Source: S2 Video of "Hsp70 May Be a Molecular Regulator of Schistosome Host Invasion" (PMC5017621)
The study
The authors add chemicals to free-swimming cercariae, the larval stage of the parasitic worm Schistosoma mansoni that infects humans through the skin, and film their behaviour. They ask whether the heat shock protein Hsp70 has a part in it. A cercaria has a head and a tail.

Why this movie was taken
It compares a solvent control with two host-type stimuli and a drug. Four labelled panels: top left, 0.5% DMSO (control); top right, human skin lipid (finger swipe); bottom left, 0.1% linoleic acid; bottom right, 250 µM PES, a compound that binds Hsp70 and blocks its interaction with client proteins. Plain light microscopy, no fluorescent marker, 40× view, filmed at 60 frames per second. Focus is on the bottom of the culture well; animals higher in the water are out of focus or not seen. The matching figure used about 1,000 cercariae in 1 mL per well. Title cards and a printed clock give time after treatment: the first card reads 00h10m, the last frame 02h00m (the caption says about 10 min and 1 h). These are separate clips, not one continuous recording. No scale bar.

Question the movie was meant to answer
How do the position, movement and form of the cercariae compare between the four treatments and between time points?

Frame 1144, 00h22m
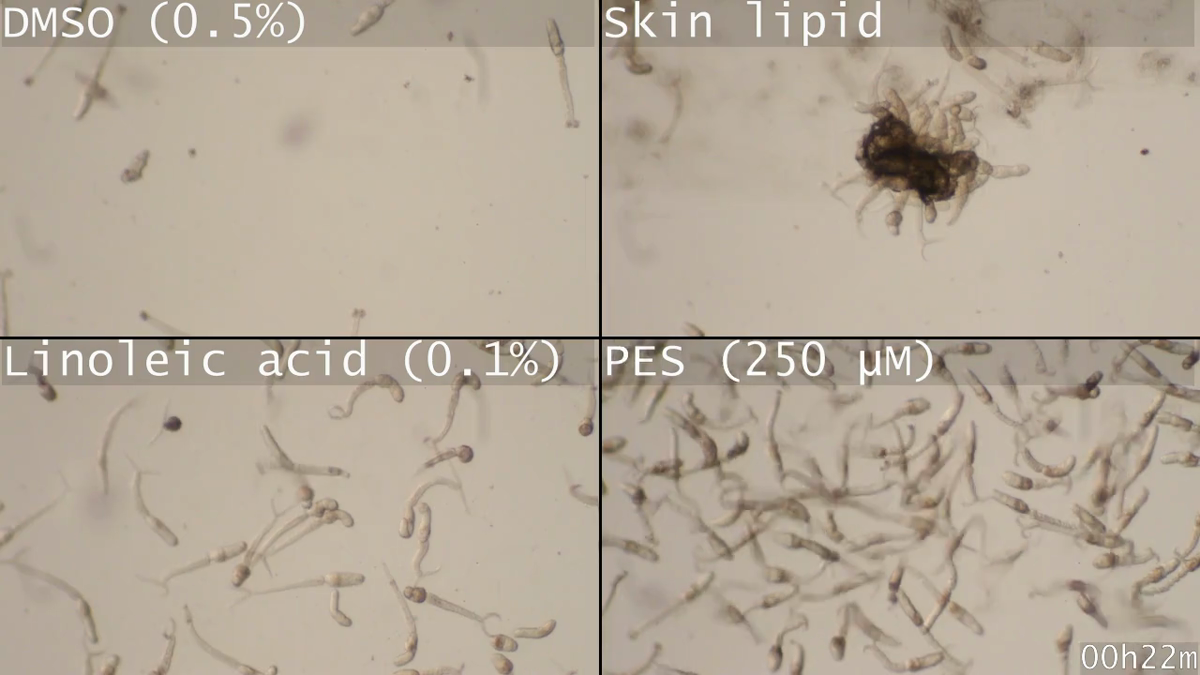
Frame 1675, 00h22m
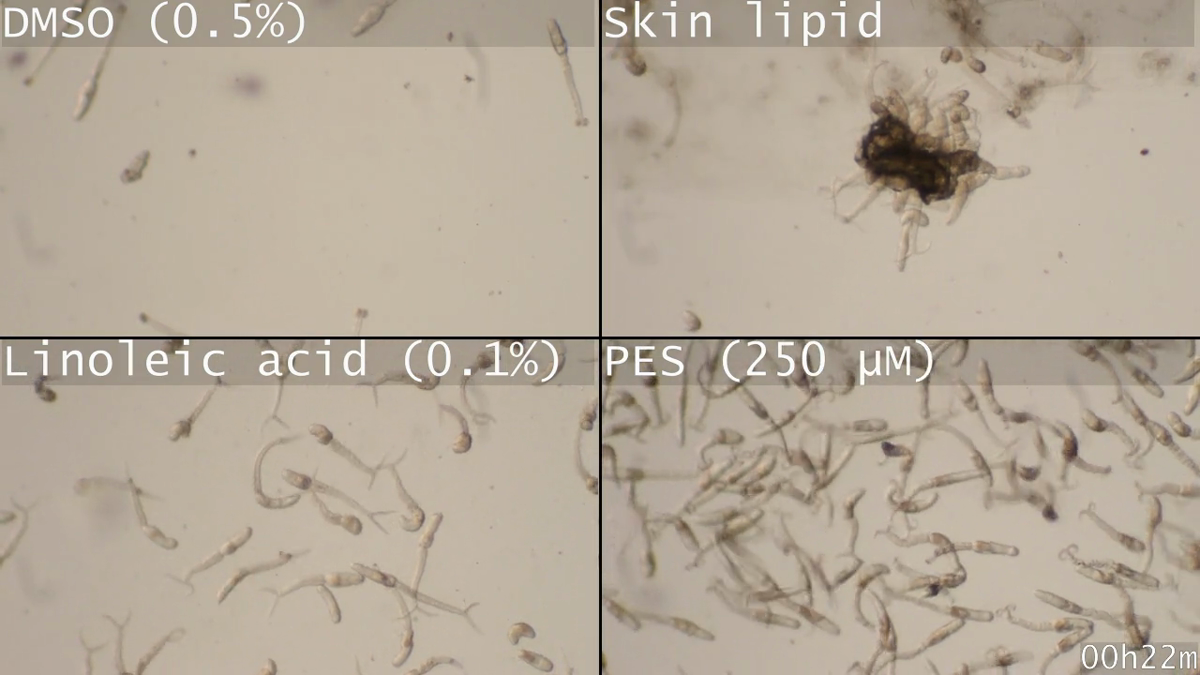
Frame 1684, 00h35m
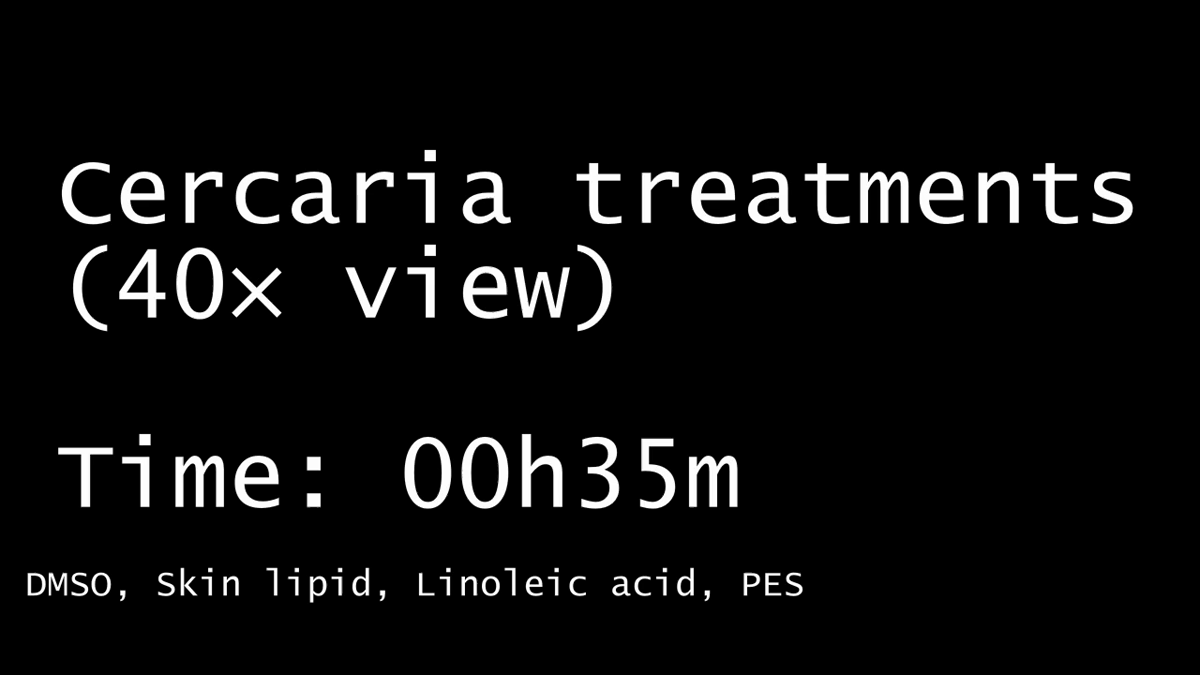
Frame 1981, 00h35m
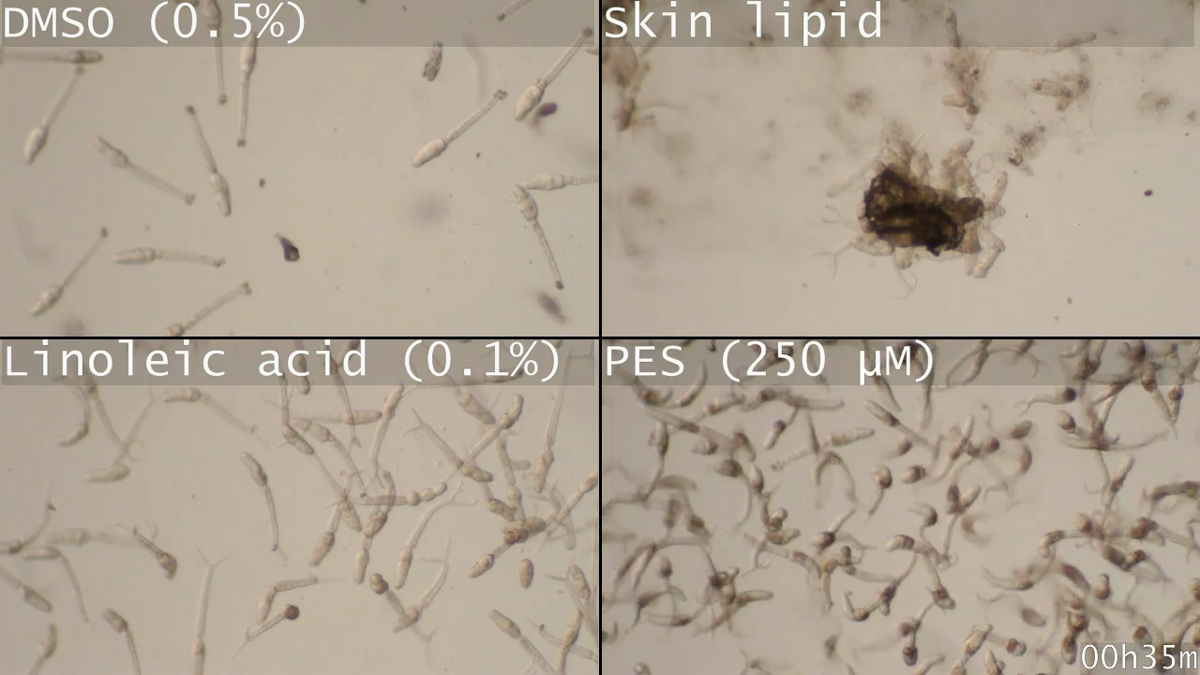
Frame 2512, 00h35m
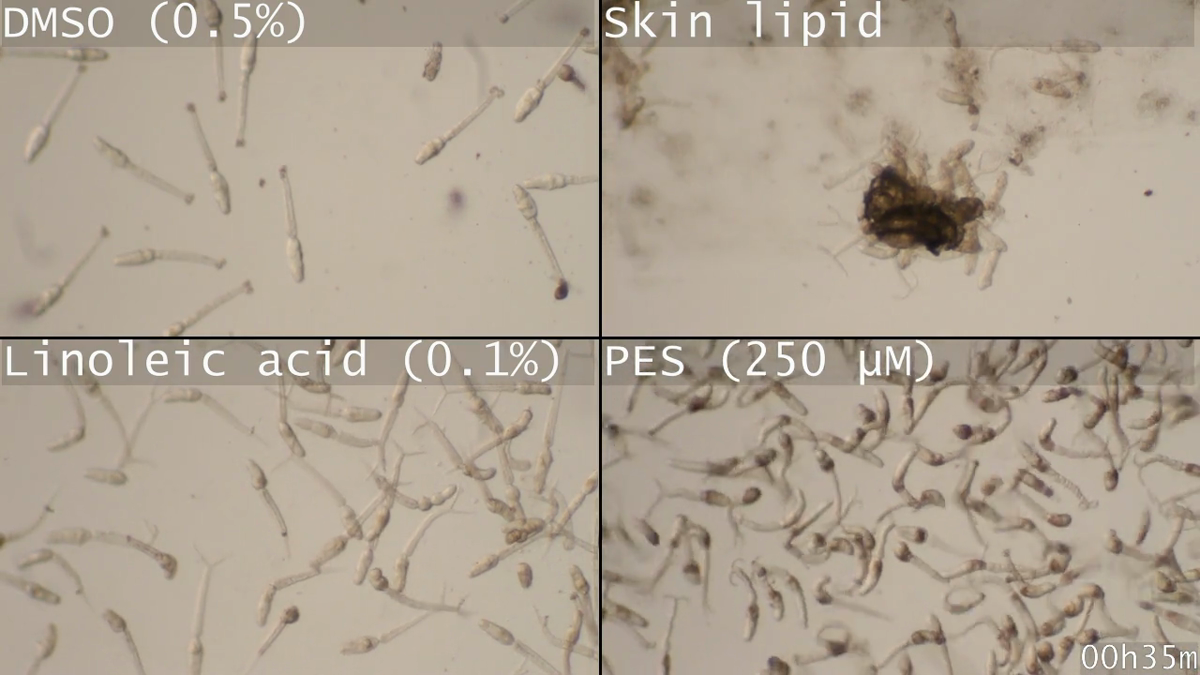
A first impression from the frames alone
PES uncouples vigorous movement from tail shedding, reversing the order seen in linoleic acid. Frames show linoleic acid larvae quietening by 35 min and mostly tailless by 1 h. PES larvae keep bending and changing place over nearly half the field from 22 min to 1 h with most traceable tails attached; many lose tails only by 2 h, when movement has fallen. Established: host fatty acids trigger creeping, gland release and tail loss. Inference: invasion may be built from separable modules, with PES starting the motor module early and tail release late. Slow injury or an off-target effect is an alternative, and overlap hides many tail junctions.

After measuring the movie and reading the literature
PES larvae move longer and shed tails later
Parasite larvae given the drug PES keep thrashing with their tails on for about an hour and shed them by about two, whereas larvae in the one well given a skin fatty acid went quiet with tails still on and had mostly shed by one hour, so the drug delays the events but does not visibly reverse their order.

No larva was followed through tail loss and no viability dye was used, so order within an individual and cause are untested. What can be compared is the state of a field of larvae at each clip.

A cercaria reaching skin leaves off swimming, creeps, releases gland contents and drops its tail. The first reader saw two timings in S2: linoleic acid (LA) larvae quiet and tailless early, PES larvae bending with tails on and shedding late. That observation holds. One-second change within larva area is 0.77, 0.80 and 0.66 for PES at 22, 35 and 60 min, then 0.35 at 2 h; for LA it is 0.70, 0.28, 0.01 and 0.00. About 30 readable PES larvae at 22 min include no certain free body; at 1 h clumps prevent a count; at 2 h free bodies are common.

The claim that PES reverses the order does not hold. At 35 min the LA well was already quiet, yet about 28 of 29 readable larvae kept their tails; free bodies prevail only at 1 h. LA therefore runs active, quieter, tailless, in the one well where tails can be read. S8 repeats early LA quietening but not tail state. PES is active first and quieter later in 5 of 5 other movies, with dose-ordered decay between 150 and 250 µM in S4. A delay is the simplest reading.

The coupling is loose. In S9 at 2 h PES larvae are mostly tailless but still move at 0.40, and in S3 at 1 h about 7 free bodies lie in an active field. The 50 µM well does not decline smoothly. Some independence of movement and shedding thus remains possible. LA quiet may also be lysis, as the authors say of 2 h larvae, and PES may act through other thiols. Death alone does not shed tails: praziquantel larvae die mostly tailed.

The paper already reports slower PES action, the tail-loss times, dose dependence, motile PES heads against lysed lipid heads, and a speculation that tail loss needs its own signal (Fig 2). Only the movement curve and LA count are added.

One lead: in S3 at 1 h about 20 of 20 readable lipid + PES larvae are tailed and moving (0.54), while lipid-only larvae are mostly tailless and quiet (0.12). It is one field with a patchy smear, and needs isolated larvae in evenly mixed lipid.

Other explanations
These can coexist. (a) LA quietening is lysis or death in fresh water, not an invasion step: about 50% as a contributor. For: motion 0.01 at 1 h and 0.00 at 2 h; the authors read flat heads as lost water tolerance and lysis. Against: no viability dye, and lysis is described only at 2 h. (b) PES toxicity or an off-target effect drives movement, then death with shedding: about 35%. For: motion 0.01 at 4 h in S4, 0.00 at 4 h in S10; MKT-077 and VER-155008 did not cause honing; PES may attack other thiols. Against: praziquantel larvae die mostly tailed (paper; motion 0.02 at 24 h), so death alone does not shed tails; the Hsp70 activator 115-7c does give honing and later tail loss. (c) Separable modules with reversed order: about 7%. The reversal is contradicted by the LA count. Separability without reversal is possible (about 30%): S9, S3 co-treatment and praziquantel favour it, none followed single larvae. (d) Density or focus artefact: about 5%; motion is normalised to larva area, but fields move between clips.

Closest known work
Nearest: PMC5017621 (the source, opened and read). Same: delay, dose effect, tail-loss times, motile PES heads against lysed LA heads, and tail loss as separable from settling. Left as new: only the motion curve and the approximate LA 35 min count. PMC7948744 (opened, passages): PES covalently modifies Hsp70 cysteines and may have other targets; no cercariae. PMC6797223 (opened, passages): a rotifer compound paralyses cercariae and blocks infection; no tail-loss timing. PMC5071895 (opened, passages): kinase signalling in mechanically transformed somules. PMC4055629, PMC3597483 (abstract openings only): PKC/ERK and worm movement; skin versus mechanical transformation. Seven searches found no other paper on PES and cercarial shedding; older fatty-acid literature may not be in this index.

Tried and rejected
Duplicate frames as the cause of static LA: none. Drift as the cause of PES motion: first and last parts of each clip agree and overlays show independent bending. Raw field change alone: rejected, density differs between panels. Automated tail scoring: not attempted because of overlap. 10x movies for tail counts: unreadable. Reversed order: rejected on the LA 35 min count. My first draft said most PES bodies kept pace with one rigid sequence; narrowed because of S9 and S3.

